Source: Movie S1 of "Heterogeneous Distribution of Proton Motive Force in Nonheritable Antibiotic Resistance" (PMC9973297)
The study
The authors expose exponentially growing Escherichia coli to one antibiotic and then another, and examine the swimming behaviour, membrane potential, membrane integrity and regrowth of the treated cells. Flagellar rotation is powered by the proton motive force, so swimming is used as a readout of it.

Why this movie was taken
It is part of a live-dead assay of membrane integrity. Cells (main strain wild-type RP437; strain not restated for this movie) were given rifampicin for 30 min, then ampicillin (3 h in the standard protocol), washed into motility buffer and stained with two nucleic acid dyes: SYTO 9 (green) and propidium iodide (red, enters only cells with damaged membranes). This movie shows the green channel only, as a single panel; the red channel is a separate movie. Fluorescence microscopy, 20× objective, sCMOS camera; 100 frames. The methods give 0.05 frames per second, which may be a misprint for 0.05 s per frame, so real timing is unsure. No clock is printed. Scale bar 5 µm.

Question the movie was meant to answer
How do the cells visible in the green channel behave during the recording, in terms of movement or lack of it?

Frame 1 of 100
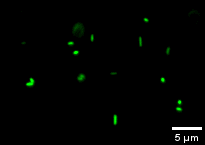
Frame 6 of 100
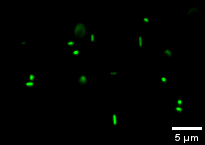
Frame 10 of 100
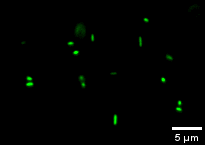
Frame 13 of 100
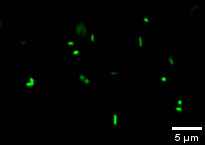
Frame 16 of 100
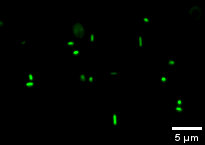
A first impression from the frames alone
Sustained one-way rotation of a tethered cell after rifampicin and ampicillin. Seen in frames: the centre circles a point near one pole at about 0.3 µm radius while the body axis turns with it. It winds up about three and a half net turns with only brief reversals, and its free end crosses the partner without being blocked. Established knowledge: a surface-attached flagellum driven by proton motive force spins the body, and wild-type motors switch direction. Inference: this cell probably keeps both membrane energization and a working motor and switch. It is a better single-cell energy readout than free travel because diffusion rarely winds steadily one way.

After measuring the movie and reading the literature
One antibiotic-treated bacterium spins in place, then stalls
One of 13 attached E. coli cells in this movie, treated with two antibiotics, turned about three and a half times in one direction around a fixed point before slowing and stopping, most likely the ordinary motor-driven "tethered cell" rotation that the source paper already describes for this movie.

One attached cell of 13 in this movie winds; the other 12 do not. The tests that would prove a motor (protonophore, motA mutant, untreated control) are not available, so the motor is inferred.

The upper cell of the angled pair does rotate. Its centre follows a clean circle (radius 1.77 px, radial SD 0.10 px) with the body axis locked to the radius, as for a cell pivoting near one pole. From frame 1 to 44 it winds 3.50 turns counterclockwise on screen, 37 forward and 6 backward steps. An uncorrelated random walk rarely gets there (p about 6e-6), but steps are correlated and block tests give p from 0.0014 to 0.13. The same axis test on twelve neighbours never exceeds 0.26 turn, including two that wobble visibly.

Several measurements limit the claim. Rotation slows after frame 42, reverses half a turn, pauses at two angles and is locked from about frame 88. The free end gets past the partner, but two of three clear reversals in the window start there, so they are poor evidence for a working motor switch.

Timing can be largely settled. Two drifting, defocused cells move so little per frame that a 20 s interval would imply diffusion several hundred to a thousandfold too slow, whereas 0.05 s is normal. The printed rate is very probably a misprint, the cell turns at about 1.6 rev/s, and aliasing is unlikely. The scale bar is probably about twofold off, since treated cells average about 3.3 µm.

Flagellar rotation of an adhered cell is the best explanation (about 90%). In Movie S3, two of six in-place tracks wind strongly, one by 10.9 turns; in S4, none of two. In the red channel four of five blobs do not wind and one dim blob gives a one-turn reading that looks like noise.

It is not new. The paper says about 45% of motile treated cells rotated in place as tethered cells do, counts them as motile because flagella power the rotation, and names rotating/tethered cells in Movie S1. Figures 1-4 and S1-S5 contain no angle trace or stall. Single-motor speed as a readout of proton motive force is established (PMC11114223), and pausing of tethered E. coli under silver has been measured (PMC10381017). That tethered rotation beats swimming as a readout is not supported: adhesion, partner contact and load confound it. What is left is one rotator that stalls, too little to claim a new state.

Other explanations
Passive rotational diffusion about a loose tether: about 7%. For: large step scatter, correlated steps, block-shuffle p up to 0.13. Against: mean drift 29°/frame with 37 of 43 steps one way; the two wobbling attached cells never exceed 0.26 net turn in 43 frames. Needs the motA or protonophore test, which cannot be run.

Frame-rate aliasing (20 s interval): about 1%. Against: MSD argument, smooth steps of at most 74°, sharp rod image.

Flow or a passing swimmer pushing it: about 1%. Against: adjacent cells stay put and no swimmer is seen near the pair.

Tracking artefact from overlap with the partner: about 1%. Against: in well separated frames the same order right-top-left-bottom is seen by eye.

For the late stall only, light damage by dye excitation: perhaps 15%, not testable with one winding rotator; one free cell was still travelling superdiffusively in frames 89-100.

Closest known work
PMC9973297 (source, opened): same movie, same conclusion that adhered rotators are flagella-powered, with population fractions; differs only in giving no per-cell angle trace.
PMC10381017 (opened, passages): E. coli tethering assays with silver, angular-velocity traces, more tumbling/pausing and inferred motor stalling; same readout and a similar rotate-then-pause pattern, different agent, larger sample, before/after comparison.
PMC11114223 (opened, passages): uses single flagellar motor speed as a linear readout of single-cell proton motive force, so the proposed readout is established; uses beads, no antibiotic.
PMC8546535 (not opened, search abstract): flagellar expression heterogeneity and antibiotic tolerance in Salmonella.
PMC7193368 (not opened, search abstract): blue excitation arrests Bacillus growth; relevant only to the light-damage rival.
Left as new: one angle trace of one cell and its stall.

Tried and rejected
Partner as a strict barrier: rejected, passed three times in frames 1-44, though two reversals start there. Other attached cells as winding rotators: 0 of 12. Centroid-angle winding as a control: rejected as noise-dominated. Bleaching as a cause of reduced motion: not supported by intensities. Duplicate frames: none. Fixed-window S3/S4 tracking was contaminated by passing swimmers and replaced by linked blobs; the S4 cell that seemed to drift 1.5 turns in a check did not qualify as a persistent in-place track. A motor-torque estimate was dropped because the scale bar is unreliable. Searches for tethered-cell rotation after beta-lactam found nothing closer than the source.

